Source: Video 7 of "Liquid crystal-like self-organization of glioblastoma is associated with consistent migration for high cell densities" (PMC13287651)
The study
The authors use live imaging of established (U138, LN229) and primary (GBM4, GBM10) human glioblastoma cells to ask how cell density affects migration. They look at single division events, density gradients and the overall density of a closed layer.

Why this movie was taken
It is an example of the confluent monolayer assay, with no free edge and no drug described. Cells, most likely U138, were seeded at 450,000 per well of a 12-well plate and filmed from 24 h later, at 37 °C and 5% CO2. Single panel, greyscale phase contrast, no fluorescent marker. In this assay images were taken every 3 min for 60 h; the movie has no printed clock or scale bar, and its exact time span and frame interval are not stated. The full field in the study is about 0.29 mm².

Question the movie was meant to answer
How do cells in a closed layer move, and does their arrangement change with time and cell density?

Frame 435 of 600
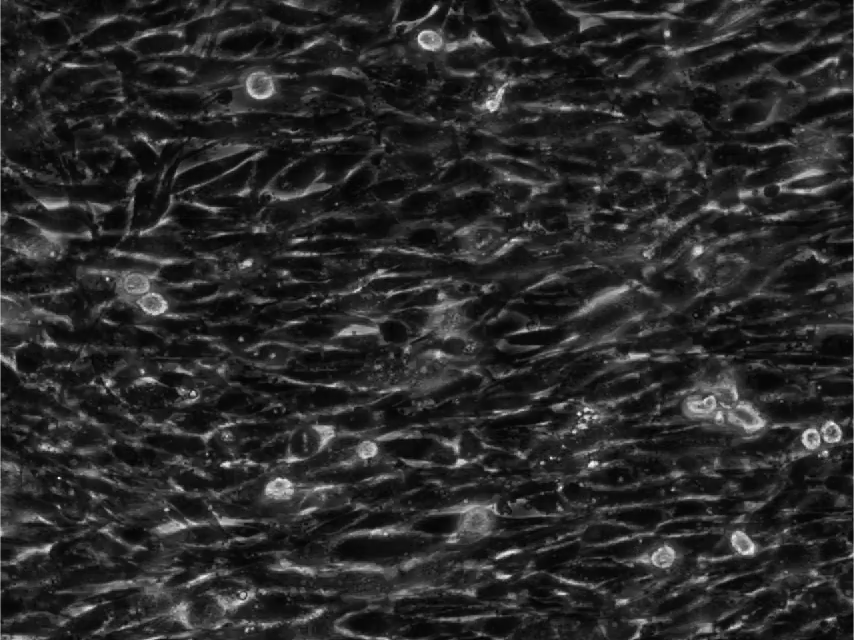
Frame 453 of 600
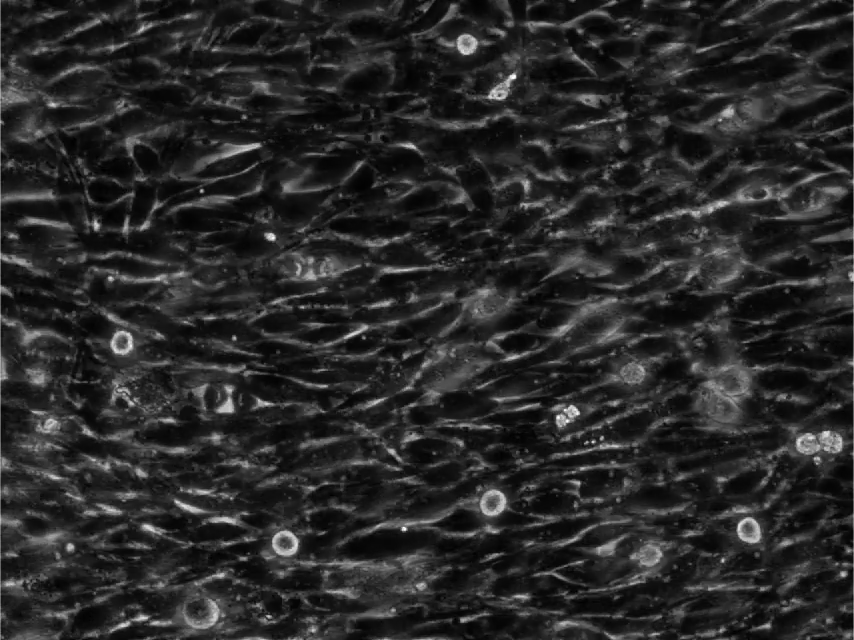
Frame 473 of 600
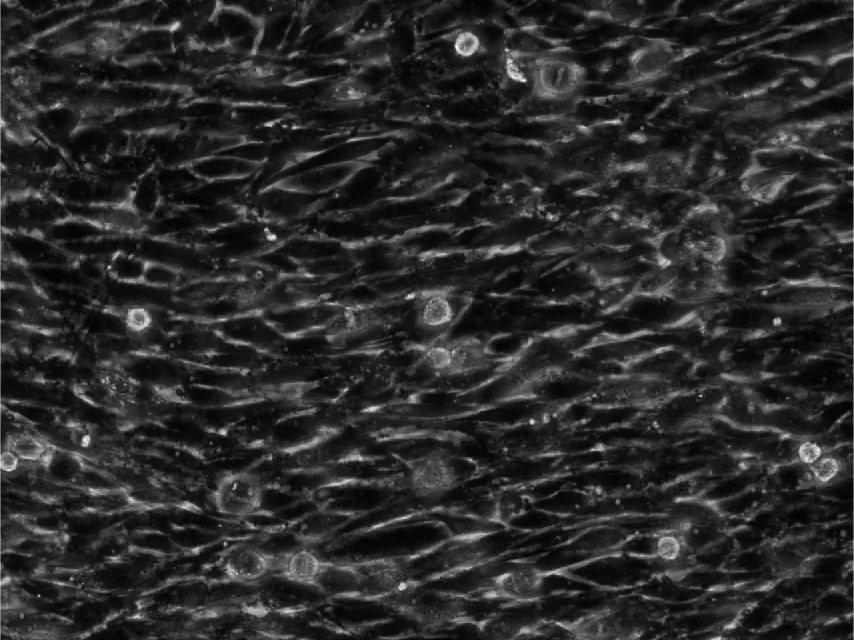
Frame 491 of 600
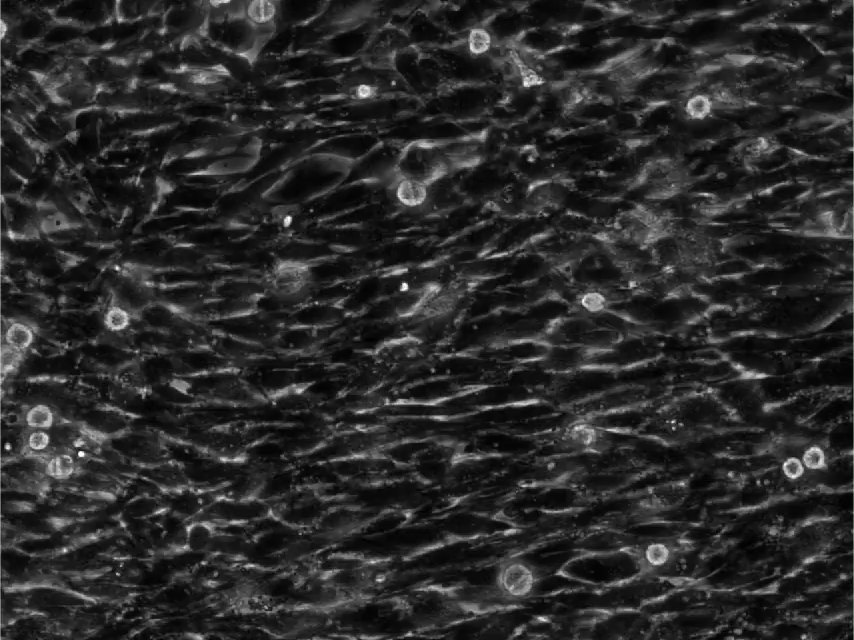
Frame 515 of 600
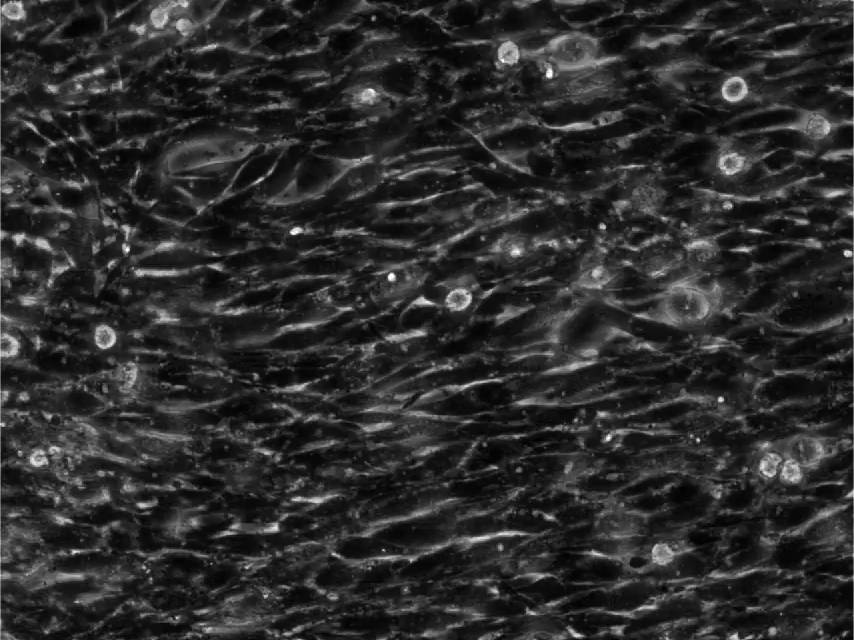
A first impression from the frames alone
Crowding may exclude daughters at division: small round cells fail to respread once the layer is ordered and packed. Seen: early round cells mostly divide and flatten back. From about frame 435 small skirtless spheres stay round, drift and accumulate (detected bright round bodies, some debris, rise from about 4 to about 12 per frame). They look smaller than plate-bearing mitotic cells, and one pair around frame 453 was noted to split in fate, with one sister flattening and the other staying round and drifting off. The rise follows most of the border-spacing tightening (by frame 331) and the order plateau (by frame 405). Known: crowded epithelia shed live cells, and mitosis loosens adhesion. Inference: a mesenchymal-like tumour sheet may have a carrying capacity enforced at mitotic exit, so that surplus daughters remain on top as detachable, possibly viable cells. Only one unequal sister pair was followed, so the mechanism is tentative.

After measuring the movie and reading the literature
Round cells accumulate on a crowded glioblastoma sheet
In this one film round cells become commoner as the tumour-cell sheet fills, but only 2 of 16 that could be traced were probably daughters that failed to spread after division; the rest were long divisions, cells that round up and flatten again, or cells rising from the sheet for unknown reasons.

Limits first: the tests that would decide (histone reporter, death dye, replating, blocked division in the same U138 layer, matched sparse culture) cannot be run on these files, and there is no second U138 monolayer movie. The one test that could be run, tracing spheres back, went against the proposal.

The accumulation is real in this film. Bright round cells rise from 2-3.5 to 10.9 per frame; births of bodies lasting at least 25 frames go 1, 3, 5, 9, 13, 9 per 100 frames, a gradual rise rather than an onset at 435. The paper's own U138 image at 0 h already shows several round cells (Fig. 1B), so they are not only a late feature.

Of 16 bodies with a visible origin, 2 are probable daughters. The best shows a metaphase plate at 309-312 and a small sphere from 318-321, followed to frame 600. Two more are possible. Given the paper's division rate, about 3 of 16 would have a division nearby by chance at 6 min per frame. Two are mothers: one with a plate visible for about 20 frames divides at 501 and both products flatten within about 8 frames; another, round for about 25 frames, splits apparently into three, also flattening. So late products can respread. Four alternate between round and flat, one reflattening after 37 rounded frames. Six rise with no division seen, some after bright beads or blebs. The pair near 453 is not shown to be sisters.

Evidence in the other direction: late spheres are smaller than early mitoses (17.4 against 20.8 um), and long-lived births rise relative to short ones, though broken tracks blur both. In other lines, ordered GBM4 loses long-lived spheres and disordered GBM10 has many: 0 of 3 repeat the pattern, but each is one movie of a different line.

The source paper states in Methods that divisions may be incomplete or cells excluded from the layer, look mitotic but last longer, and are discarded after 60 minutes. None of its seven figures counts them. The nearest paper opened reports viable, reattaching floating carcinoma cells, some leaving after division.

Seen: accumulation, mixed origins, reversibility in 4 of 16. Inferred: position on top of the sheet. Untested: crowding as cause, viability, a carrying capacity. Exclusion at mitotic exit as the main source is not supported (about 8%); a mixture is best (about 65%). Scoring was by one unblinded reader, and divisions hidden in the dark layer or off-field could have been missed.

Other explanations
1. Daughters excluded at mitotic exit as the main source: about 8%. For: #22 and #38 (2 of 16); late spheres have about 0.58 of early mitotic volume by diameter cubed. Against: 12 of 16 not daughters as far as seen; 4 of 16 near chance; key pair not shown to be sisters; both products of b6 at 501 and those of #41 at 461 respread in the late packed sheet, as did b1's at 443; ordered GBM4 shows no build-up.
2. Prolonged mitosis: part of the answer (2 of 16), about 10% as main source. For: about 25 rounded frames in #41 and about 26 in b6, against a paper example of very roughly 45 min rounded (Fig. 3). Against: my early comparison sample was selected for <=16 frames, so a lengthening with time is not shown; #22 never divides in >250 frames, and b7/b8 flattens without visible division.
3. Dying or condensed cells as the largest class: about 25%. For: bright spots, blebs or fragments before s2, s5, s13, #16. Against: #30, #66 and b7/b8 reflatten; #22 keeps a smooth ring for >250 frames.
4. Accumulation by drift-in and time: contributes (right pair, s10, s12 enter from edges), not sufficient, since births inside the field rise too.
5. Detector or brightness artefact: <5%.

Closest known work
Nearest opened: PMC8124513 (passages). Adherent SW620, C33a and HeLa cultures release viable round floating cells that reattach; HeLa mainly at high confluence; a supplementary video includes SW620 cells that divide and then detach. Same: crowding-linked rounding and detachment, reversible, sometimes after division. Differs: carcinoma lines, no ordered sheet, no lineage tally. What is left as new: only the case (probable U138 glioblastoma, ordered sheet) and the 16-body origin tally; not the phenomenon.
Abstracts only, not opened: PMC12571905, crowded low-energy live epithelial cells extruded; PMC6224566, Src-transformed cells use mitosis to extrude; PMC7614879, Ras and respreading after mitosis; PMC10112887, model of extrusion at nematic/hexatic defects, and PMC10019763, nematic myoblast sheet forming a second layer; PMC3382600, confinement causes multi-daughter division (relevant to #41).

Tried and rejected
First ring-detector script returned nothing, rewritten. Automatic short-versus-long ratio (early 9 long and 180 short births; late 31 and 170) goes in the first reader's direction but was rejected as a respreading-failure rate: long spheres break into short tracks, and many in-layer mitoses never look like rings. Random sample of early round events: 7 of 8 flattened, 1 left bright fragments; the late sample of 14 repeated the same spheres (b7 and b8 are one object, b9 and b13 one cell), so no late failure rate is given. Longer mitosis with time: not claimed, because the early sample was capped at 16 frames. Mitomycin movie as a no-division control: ring detections still rise 7.0 to 22.3 per frame, but area and false positives rise too and it is LN229. U138 exclusion movie as density control: scale differs. 'Densest at the margins': not tested. Dropped from my first version: the statement that mitoses last longer, as a general claim.

